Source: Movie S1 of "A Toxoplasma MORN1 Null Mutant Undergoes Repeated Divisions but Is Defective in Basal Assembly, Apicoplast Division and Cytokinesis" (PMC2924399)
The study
The authors made a conditional MORN1 knock-out in Toxoplasma tachyzoites, in which adding anhydrotetracycline (ATc) shuts off the only remaining MORN1 copy, and test what MORN1 does in parasite division. Toxoplasma normally divides by building two daughters inside a mother cell.

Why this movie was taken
To follow the apicoplast, a single-copy plastid-like organelle, in living parasites as MORN1 is being depleted. The parasites grow inside human fibroblasts. YFP-IMC3 (green) marks the cortical cytoskeleton of mothers and of daughter buds; FNR-RFP (red) marks the apicoplast. ATc was added 12 h before imaging and depletion continues during it. Single panel, widefield fluorescence, 37°C, corrected for drift. The caption gives 10 min per time point and 14 h of imaging; the file has 61 frames, so the exact time span is unsure. No clock is visible in the first and last frames. Scale bar labelled 15, unit not printed, presumably µm.

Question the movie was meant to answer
How do the apicoplasts and the daughter buds behave over successive division attempts while MORN1 is being lost?

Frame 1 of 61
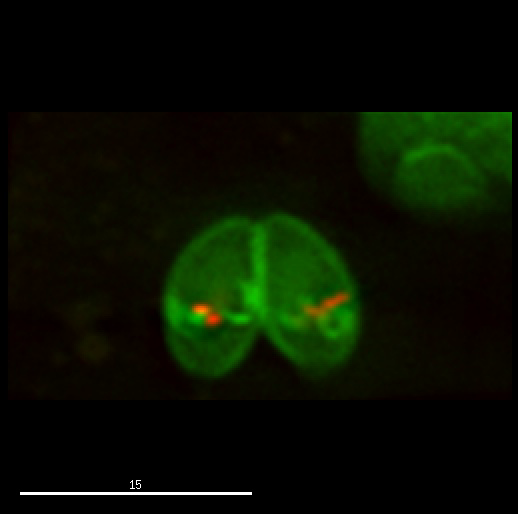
These are two Toxoplasma tachyzoites lying side by side, probably sisters sharing one vacuole inside a fibroblast. YFP-IMC3 outlines each mother's cortical cytoskeleton, the protein meshwork under its membrane skeleton. Normally, two daughter scaffolds assemble inside the mother and grow from their apical ends toward their basal ends, enclosing a nucleus and organelles. The single apicoplast cannot be made afresh: in earlier work, it elongates with its ends tied to the duplicated centrosomes, so that each bud receives one end. MORN1 forms a ring at the growing basal edge of each bud, which narrows as budding finishes. Removing MORN1 asks whether buds can still close and separate, and whether the apicoplast can still be split between them.

Both parasites appear to be early in budding, roughly in step. Each holds compact, IMC3-rich arcs or patches well inside its cortex, including a small ring in one cell, which fit young buds, though their number is hard to count in widefield. The apicoplasts lie beside them: one is two-lobed, the other a long, bent rod, as expected during elongation or segregation. Two lobes need not mean fission is complete. After 12 h of ATc, MORN1 should be falling, but this frame shows intact mothers and still-initiating buds, with no clear defect yet.

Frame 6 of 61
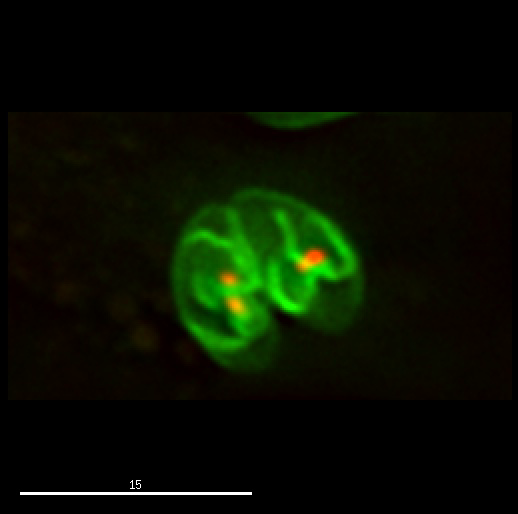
Both parasites are now well into budding: within roughly an hour, the compact patches have become long, curved daughter walls that fill much of each mother. IMC3 is brighter in these walls than in the mother cortex, as expected of freshly assembled scaffold. In the right-hand parasite, two cup-shaped buds are clear, each closed at one end and extending from the other. The left-hand one holds overlapping arcs that could be two obliquely viewed buds or more.

The apicoplasts part ways. In the left-hand parasite, the two lobes drew apart on a thinning bridge, which vanished within about 20–30 minutes, leaving two separate bodies, as fission would. The right-hand rod also pinched, but its bridge kept about 40% of the lobes' FNR-RFP signal, where an equally wide gap between the left-hand plastids had almost none. The waist then filled in, and the plastid drew back into one thick body about half its former length. This looks like fission begun and not completed; elongated plastids can also collapse back in normal division [PMC10653800], so a later cut is still possible.

Whatever MORN1 remains, these parasites can still build and lengthen buds. Basal closure, where loss of the ring would probably matter most, has not been tested yet.

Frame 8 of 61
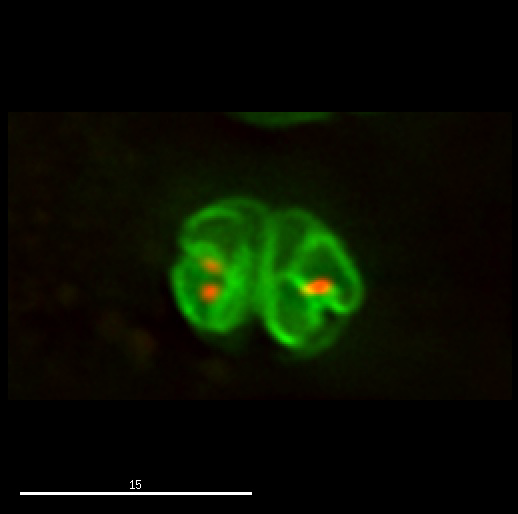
Both parasites are moving from lengthening their buds to late budding, when daughters fill the mother and take over her outline. In roughly 20 minutes, the daughter scaffolds have pushed out to the mother cortex, and the weakly labelled space between bud tips and mother has shrunk. The left-hand parasite looks furthest along: a cleft now indents its side where two daughter walls meet, probably the start of emergence, although the pair has also tilted.

The apicoplasts still differ. In the left-hand parasite they stay as two bodies, which supports completed fission. A daughter wall briefly appeared between them, but in the present view I cannot assign one to each bud. In the right-hand parasite, the plastid remains one thick body with no waist, lying across the inner bud walls, so the earlier pinch has not resumed although both buds are within reach.

So the buds are widening and probably surfacing, but their basal ends are not resolved, and neither closure nor a failure to close can be claimed.

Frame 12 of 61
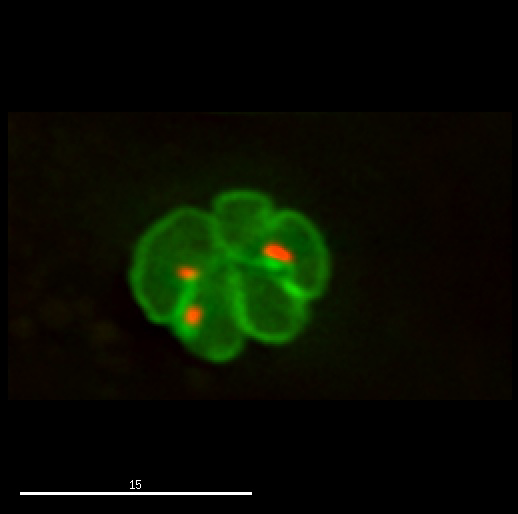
The daughters are emerging: over roughly 40 minutes, their scaffolds replace the mothers' smooth outlines, and the pair becomes a lobed cluster. The left-hand parasite leads, one daughter bulging out within the first interval; the right-hand one then deepens its clefts. IMC3 becomes thinner and more even around the lobes, as expected when daughter scaffolds mature into the new cortex, but stays strong where neighbouring walls meet.

The left-hand parasite has now placed one apicoplast in each of two lobes, supporting fission and segregation. The right-hand one keeps a single, uncut rod, which moves from across the inner walls into one daughter. The lower daughter has no visible plastid, so unequal inheritance is likely, though one out of focus cannot be excluded.

The right-hand parasite also forms a third, plastid-free lobe on the side toward which its two cups had opened: perhaps unpartitioned mother cell body, or an extra bud. The lobes still converge centrally, so emergence has progressed, but basal closure and separation remain unproven. Incomplete closure would fit MORN1 loss, yet normal daughters also often stay linked at their basal ends by a cytoplasmic bridge, in a rosette [PMC9103881].

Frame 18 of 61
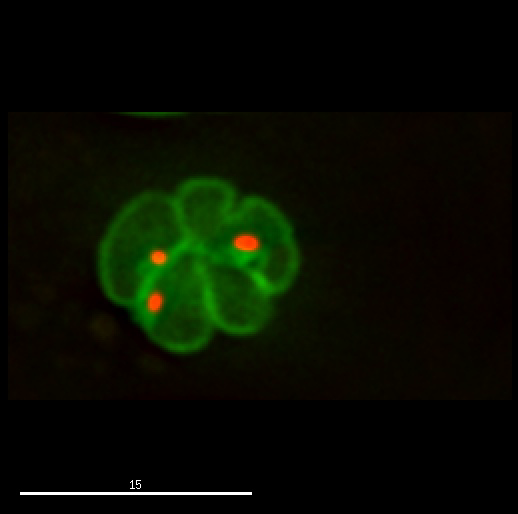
The parasites have stalled between emergence and separation: after the rapid lobing earlier, the same five lobes persist for about an hour, still meeting at a common centre. No new buds appear inside them, so this looks like a pause between budding rounds. The strongest IMC3 signal, between the right-hand parasite's daughters, fades by about a fifth, but the surrounding cortex fades equally and it stays about twice as strong; bleaching or general turnover explains this better than local maturation. Beside it, under the large plastid, IMC3-rich walls come to enclose a small dark pocket, perhaps a fold or residual space where the two daughters' bases meet.

The right-hand rod shortens and thickens without splitting, toward the compact shape of a resting plastid. Of the left-hand pair, one rounds up and the other becomes slightly oval, one still in each daughter. The right-hand plastid remains larger than either, supporting inheritance of an undivided organelle. Its two companion lobes remain plastid-free throughout, making a brief loss of focus less likely.

The plastid-bearing lobe and the third lobe lack a clear wall between their inner halves, so they may share cytoplasm. This persistence favours failed basal closure, as MORN1 loss would predict, but normal daughters can stay joined by a residual body, and widefield cannot resolve the connection.

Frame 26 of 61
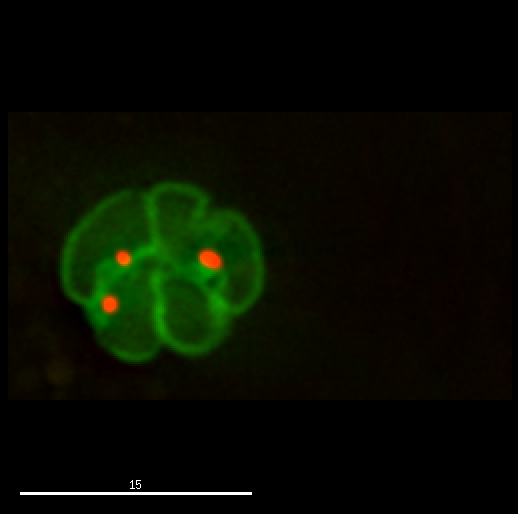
The parasites remain between budding rounds: over roughly 80 more minutes, the five lobes turn slightly as a group, form no distinct new buds, and do not separate. Their joint outline widens by about 6% in area, a slow growth that fits G1, which in earlier work takes up about half of the tachyzoite cycle [PMC12345243], so the pause need not mean arrest.

The apicoplasts behave as expected for that phase, staying compact without elongating or dividing. The left-hand daughters keep one small plastid each, while the right-hand parasite keeps its single larger one.

The third lobe and the plastid-bearing daughter still share an open interior, divided only by a shallow outer cleft. This strengthens the view that they are one incompletely partitioned cell body. The lower, plastid-free daughter instead shows a clearer inner boundary, perhaps from closure or tilt. If it is sealed, it has probably lost its plastid lineage. The lasting open interior fits a basal defect from MORN1 loss, but does not prove it.

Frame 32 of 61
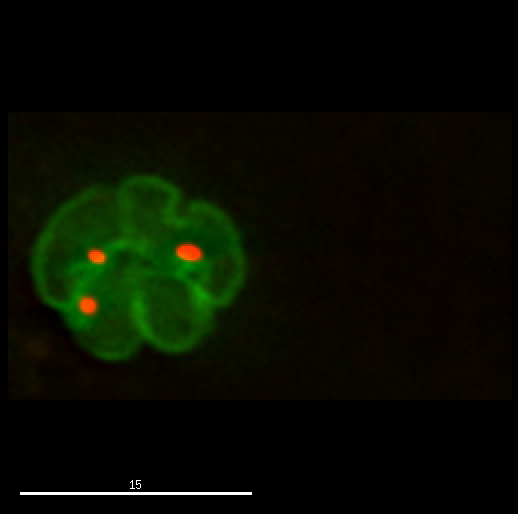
The parasites still appear to be between budding rounds: over roughly another hour, the same five lobes stay joined, and no new IMC3-rich bud appears within them. The cluster's outline widens by another 6% or so, close to a fifth since emergence, which could be continued G1 growth or flattening. Attachment has now lasted over three hours, but that alone does not show a defect: normal tachyzoites often stay linked at their basal ends by a cytoplasmic bridge, in a rosette [PMC9103881]. The better evidence is the wide opening between two of the right-hand parasite's lobes.

The apicoplasts remain three. The right-hand parasite's large plastid, and one of the left-hand pair, look slightly more oval at the end. This could be the start of elongation for the next division, but it is no larger than the earlier fluctuation and may be tilt.

The plastid-free daughter keeps a rounded boundary, with a faint inner edge that favours closure. The third lobe and its plastid-bearing neighbour still share an open interior; their outer cleft looks sharper only in this last view, which is slightly defocused, so I would not call it new partitioning.

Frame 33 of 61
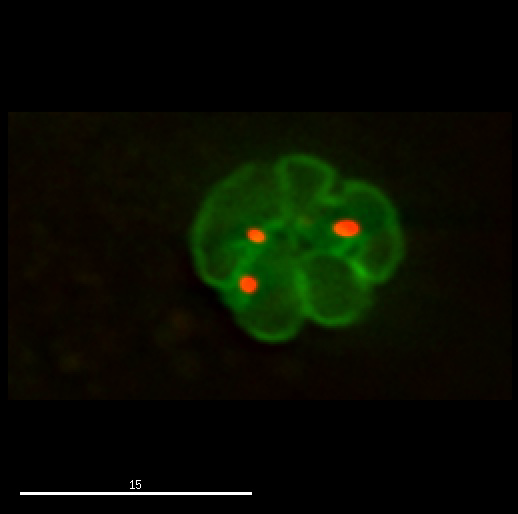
The parasites did not visibly advance over this single interval of about 10 minutes. The whole cluster jumps by more than half its width, but its five lobes and three apicoplasts keep their arrangement, and a faint patch of host background appears to shift with them. This is a field or registration offset, not gliding or separation.

The parasites therefore still look paused between budding rounds: no IMC3-rich bud appears inside any lobe. The large apicoplast stays oval at about the same length, so this frame adds no evidence of further elongation toward the next division.

Slightly sharper focus shows the plastid-free daughter with a more continuous inner edge, modestly favouring closure of its basal end. The third lobe still tapers into the shared centre without a clear basal wall, so incomplete partitioning remains the better reading. A very dim FNR-RFP spot near its base is too weak, in one frame, to count as a plastid.

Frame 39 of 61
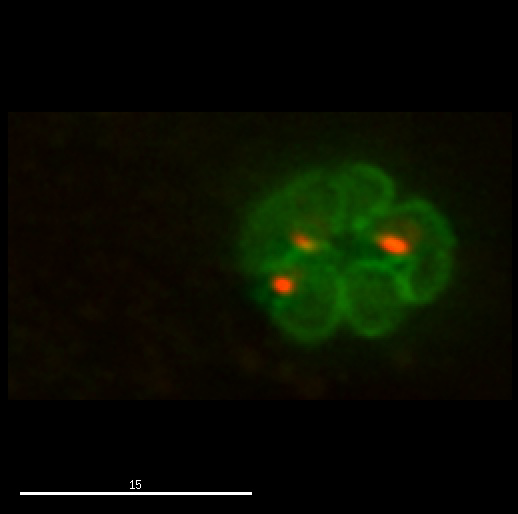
The parasites still seem to be between budding rounds: over about another hour the five lobes stay joined and none shows a recognisable pair of buds. One small IMC3-rich spot does appear at the base of the third lobe and persists at about the same strength. It could be scaffold gathered where that lobe narrows, overlapping walls seen end-on, or a very early bud. It needs to grow into an arc or cup before I would call it budding.

The apicoplasts give no sound evidence of entering division. One left-hand plastid becomes narrower and longer toward the shared centre, but all three gain a hazy halo on the same side as the cortex blurs, so loss of focus explains this better than elongation. Each stays a single body.

The plastid-free daughter keeps a continuous inner wall through these shifts, strengthening the case that it closed without an apicoplast. The faint FNR-RFP spot near the third lobe's base has not persisted, so that lobe still has no demonstrated plastid.

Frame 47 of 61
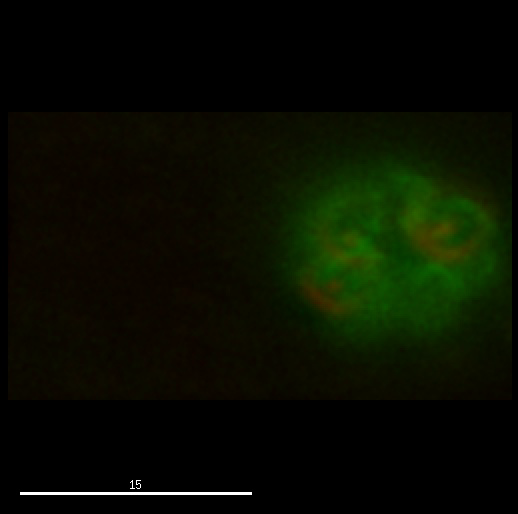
The parasites stay joined as one cluster over roughly 80 minutes, with no sign of separation, but whether they have entered the next budding round cannot be read here. The apicoplasts seem to turn from compact bodies into crescents with a central spot. U-shaped plastids do occur during division, but all three change together, open the same way and dim while the cortex blurs, so this is almost certainly loss of focus.

FNR-RFP still comes from the same three lobes, so the unequal inheritance appears to persist. The plastid-free daughter's inner edge remains faintly visible and shows no plastid of its own.

The IMC3 still visible beside the upper left-hand plastid lies along the basal wall that has separated the two left-hand daughters since emergence, so it need not be new scaffold. The spot at the third lobe's base can no longer be followed, so early budding is neither shown nor excluded.

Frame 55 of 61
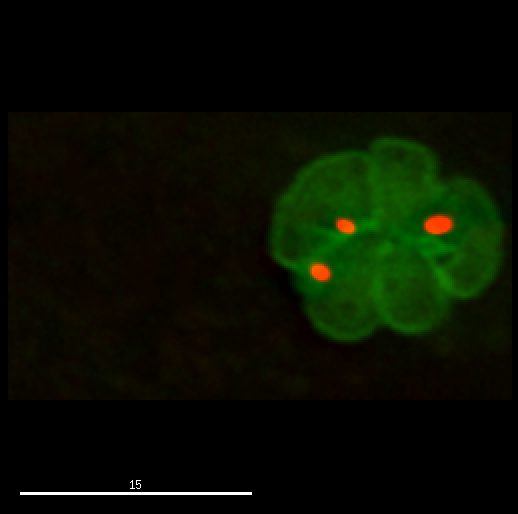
The parasites remain one joined cluster, and no apicoplast has divided. Once focus returns, the crescents are immediately three compact ovals again, confirming that they were an optical effect. Through the focused part of these 80 minutes the plastids stay compact and as far apart, with no sign of the elongation that precedes fission.

The parasites have nevertheless kept growing: their joint outline is roughly 15% larger than when last near focus, and the cleft between the third lobe and the plastid-bearing daughter is much deeper. Both lobes may have grown outward around their common base, although a different focal plane could contribute.

IMC3-rich walls fork beside the upper left-hand plastid and border the small pocket under the large one. Both structures were there soon after emergence and barely change, whereas earlier buds grew from patches into long walls in under an hour. Persistent, folded walls where the basal ends meet are therefore more likely than new buds.

The plastid-free daughter still has none, while the wall between it and its left-hand neighbour becomes less distinct. Tilt could cause that, so its sealing is not settled. Growth without a second set of buds suggests division is lagging; attachment alone could also be a normal rosette.

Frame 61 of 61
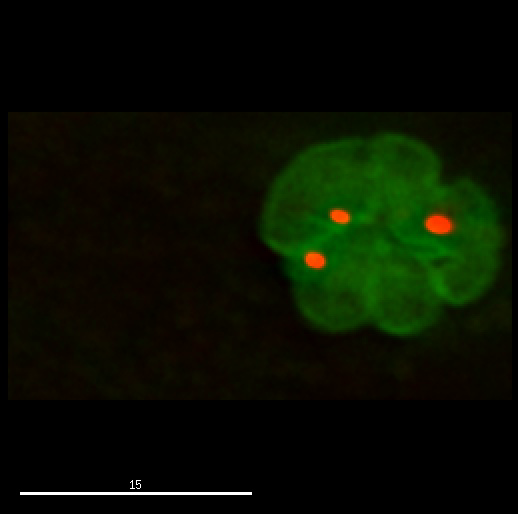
The parasites end the movie still joined, with no completed second division. Over this last hour or so, the clefts between the upper left-hand daughter and the third lobe, and between the two lower lobes, become shallower and their walls blur. This could be lobes merging again, but other clefts stay deep or deepen while the large apicoplast tilts, so a turn of the cluster is likelier.

The large apicoplast swells slightly but keeps its oval proportions, and none of the three elongates or splits. The IMC3-rich wall running from the shared centre to the pocket beside the large plastid now reads as a longer, doubled band. It extends a boundary present since emergence, so without a closed cup I read it as basal walls seen from a new angle.

About eight hours have passed since emergence, and normal tachyzoites cycle in roughly six to eight, so the next round is probably late or failing, although imaging stress could contribute. In other work, parasites lacking MORN1 can start new daughters after failed cytokinesis, but multiply more slowly [PMC2816694]. Only one round is clearly shown here: buds formed and grew, two lobes kept an open interior, and one apicoplast apparently went uncut to one side. That fits loss of MORN1's basal role, without an untreated control here to prove it.

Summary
Toxoplasma normally builds two daughter scaffolds inside each mother. Each encloses a nucleus and one end of the dividing apicoplast, then closes basally, where MORN1 normally forms a ring. Times assume 10 min per frame; the 14 h in the caption would stretch them by about 40%.

At 0 min, both parasites held young IMC3-rich buds beside elongated or two-lobed apicoplasts. By 50 min the buds were long cups and the left-hand plastid had split; the right-hand one had pinched at 20–30 min, then drawn back into a single body. By 110 min daughters had emerged as five lobes. The left-hand pair carried one small plastid each; the right-hand parasite's undivided plastid lay in one daughter, leaving its sister and a third lobe apparently without any.

From then until about 10 h the lobes stayed joined while their outline grew by roughly 45%. Two of the right-hand lobes kept a shared open interior, probably from incomplete basal closure. The three plastids neither elongated convincingly nor divided. IMC3-rich walls at the lobe bases persisted from soon after emergence without forming recognisable buds, so the second round was probably late or failing.

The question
The movie answers this partly. Under MORN1 depletion, daughter buds still start, lengthen and emerge (frames 1–12), but no separation follows (frames 12–61). Joined parasites alone do not prove a defect, because normal tachyzoites often stay linked in rosettes by a basal bridge [PMC9103881]; the open interior is the stronger sign. The apicoplast behaves differently in two neighbouring parasites: one splits and shares it (frames 2–12), whereas the other pinches without separating (frames 3–5) and apparently passes it uncut to one daughter, where it remains single to frame 61. This fits roles for MORN1 in basal completion and, directly or indirectly, plastid division; in other work, parasites lacking MORN1 fail to separate and some lack apicoplasts [PMC2816694]. It does not show successive attempts clearly, because only one round is legible and focus is lost around frames 40–47. Widefield cannot resolve basal openings, MORN1 itself is not seen, and this movie has no untreated control.

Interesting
1. Two neighbouring parasites, budding nearly in step, differ in plastid fission, and the failing one pinched before re-joining. Remaining MORN1 might straddle a threshold, or fission might depend on bud geometry. The difference is fairly certain, its cause is not. Image tagged MORN1 and the fission dynamin DrpA with the plastid in many sister pairs during graded ATc depletion.

2. The right-hand parasite yields a third, plastid-free lobe, open toward its plastid-bearing neighbour (frames 12–32), on the side toward which the buds had opened. It could be unpartitioned mother cell body or an extra bud; I favour the first, with moderate confidence. Its outer cleft deepens late in the movie. Three-dimensional imaging with apical, centrosome and DNA markers would separate them, and photobleaching a cytosolic reporter would test continuity.

3. The cluster's outline is about 20% larger at frame 61 than at frame 32, although no division is visible, and the small plastids hardly grow. Growth may continue while division is blocked; flattening or tilt could contribute, so confidence is moderate. Measure volume and DNA content over time, with and without ATc, and follow whether the plastid-free daughter survives into another host cell.

